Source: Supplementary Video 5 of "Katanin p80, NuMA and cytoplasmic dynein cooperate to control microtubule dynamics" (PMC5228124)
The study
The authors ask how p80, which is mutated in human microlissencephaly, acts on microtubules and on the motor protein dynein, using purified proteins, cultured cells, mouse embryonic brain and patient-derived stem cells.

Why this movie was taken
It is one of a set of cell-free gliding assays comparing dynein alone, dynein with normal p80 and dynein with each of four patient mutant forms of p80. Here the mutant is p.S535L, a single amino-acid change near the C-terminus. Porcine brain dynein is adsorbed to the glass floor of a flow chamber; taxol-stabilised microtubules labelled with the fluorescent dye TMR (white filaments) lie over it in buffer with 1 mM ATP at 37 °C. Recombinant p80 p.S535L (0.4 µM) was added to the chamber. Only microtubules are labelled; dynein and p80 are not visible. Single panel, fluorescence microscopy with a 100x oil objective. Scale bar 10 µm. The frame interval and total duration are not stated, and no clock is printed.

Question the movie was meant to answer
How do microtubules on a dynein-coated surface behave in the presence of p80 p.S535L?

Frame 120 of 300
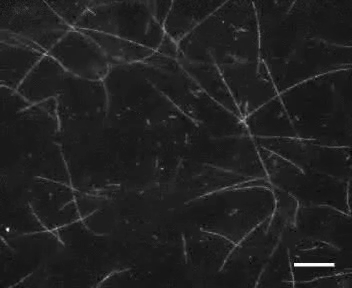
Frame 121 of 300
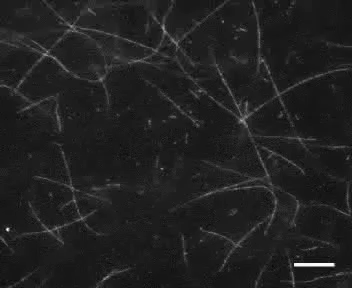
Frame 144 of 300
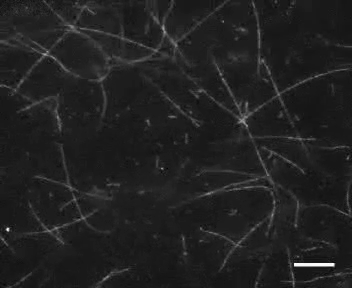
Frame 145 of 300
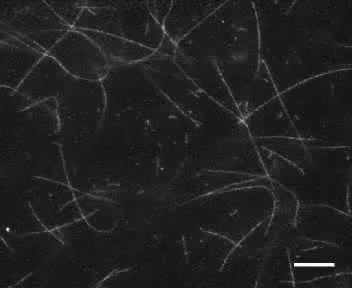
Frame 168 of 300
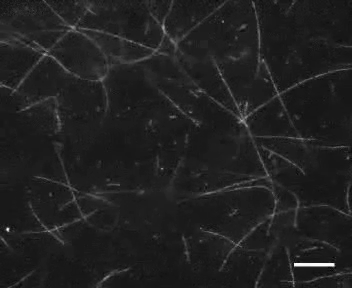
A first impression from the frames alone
One microtubule creeps 1–2 µm along its axis past a static neighbour, then nearly stops. Seen: the spots on the upper arched filament move toward the junction with the star's long arm, mostly between about frames 110 and 240, then almost halt; the hooked neighbour's spots hold, so stage drift cannot explain it. Known: gliding under a working dynein team is much faster in the companion dynein-alone movie. Inference: a few motors may still step against many static contacts, or strained contacts may yield one after another. A stop-start course would mean S535L leaves residual force production instead of fully blocking dynein.

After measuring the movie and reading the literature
One microtubule creeps although its dynein is blocked
With a mutant p80 protein that should stop dynein, one microtubule slid about 1.3 to 1.6 µm along its own length past nearly unmoving neighbours, far slower than normal dynein-driven gliding, and the movie cannot say whether a motor or passive slippage moved it.

What is missing comes first: there is no ATP-free control, no polarity mark and no second S535L movie, so what moves this filament cannot be tested.

The creep itself is real in 1 of 34 usable segments. Dynein fixed to glass normally pushes microtubules along their axis at about 1 µm/s; the paper reports that p80 S535L suppresses this. Here one filament's speckle pattern slid rightward by 5.25-6.75 px in every window along its length, or 1.3-1.7 µm, about 1.2-1.55 µm after removing drift. Three neighbours moved 0.5 px or less; the hook's left limb, overlapping the creeper, read 1.25 px. An injected slide of 5.5 px was recovered in 32 of 32 and 34 of 37 segments. Some readings disagree: refresh frames alone overshoot to 8.25 px, and one short left half gave -1.75 px, not reproduced with longer windows.

The slide ran fastest in frames 114-222 and about three times slower before and after. A straight line fits with R2 0.96 and the codec refreshes every 24 frames, so stop-start motion is not shown. Peak creep is 5-6% of the faster gliding path in Movie 1 and 9-15% of the slower one, if frame intervals match.

In the survey, 6 of 34 S535L segments, 3 of 12 L540R segments and 0 of 32 normal-p80 segments moved over 1 px. Stricter checks leave 4 of 34 and 1 of 12, besides the target on its longer path. Noise-matching the normal-p80 movie gave 1 of 29 above 1 px and none above 2 px. With one movie per condition, and looser filaments in the mutant movies, preparation and mutation cannot be separated.

I lean slightly to passive slip of a partly held filament (about 45%) over residual dynein stepping (about 40%). A free, out-of-focus tail supports slip, and a Movie 6 filament visibly comes loose. Fifteen steps forward to one back fits stepping, strain release or flow. I withdraw an earlier argument from opposite motion next door; it failed re-testing.

The paper half-contains this: Fig. 1e plots about 0.02 µm/s by eye for normal p80 and both mutants, close to this filament's inferred 0.03 µm/s. It describes no creeping filament in the passages read. The nearest opened paper shows Lis1 slowing rather than abolishing dynein motion. What remains new is a single slide of unknown cause.

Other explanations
1) Residual dynein stepping against blocked dyneins (about 40%). For: steady direction, 1 mM ATP present, a rate a few per cent of gliding, and the Lis1 precedent of slowed motion. Against: 1 of 34 segments >3 px here; no polarity marks or ATP-free control.
2) Stage drift (<2%). Field drift is 0.52 px; three neighbours moved 0-0.5 px. For: the hook's left limb shows 1.25 px, though it overlaps the creeper.
3) Compression artefact (about 5% for the shift, high for any stop-start pattern). The shift persists in refresh frames alone, though its size there overshoots and some correlations are only 0.3-0.5.
4) Apparent shift from bending or overlapping filaments (about 8%). Against: six windows along the filament agree at 5.25-6.75 px, including those away from the overlap. For: two short half-segments disagreed, and the left end lies a few pixels higher late in the movie.

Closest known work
Nearest opened: PMC3438448. Lis1 slows yeast dynein to about 7 nm/s and slows gliding by about 60% while motors stay attached. Same: a dynein-binding lissencephaly protein leaves slow motion. Differs: Lis1 rather than p80, yeast dynein, all motors slowed uniformly.
PMC5228124 (source, opened): same movie, average velocities only. Left as new: the single-filament slide itself, 1 of 34 segments, with cause unknown.
PMC4569553 (opened): speckle kymographs and cross-correlation of gliding microtubules; same method, no inhibitor.
PMC4359366, PMC5413349, PMC3762337: search abstracts only, not opened.

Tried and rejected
Whole-field drift (0.52 px, too small). One continuous filament through the junction: right-hand tip static, traced length 60.8-62.6 px, so not supported. Stop-start stepping: confounded by 24-frame refreshes and R2 0.96 for a straight line. Opposite motion of the right-hand filament: not robust, withdrawn. First automated pass gave false large shifts (for example -9 px in Movie 2 at correlation 0.52), replaced by joint tracking. Simple lag correlation in Movie 1 locked to static crossings, replaced by shear estimates, where one path returned no value; the same bias could hide slow movers. Moving the sampling path sideways by 1 px changed little, but the sampling band is 5 px wide, so this is a weak test. L540R long filament: manual longer path -1.75 px against -3 to -4 px automated; one of its two segments fails the half test.

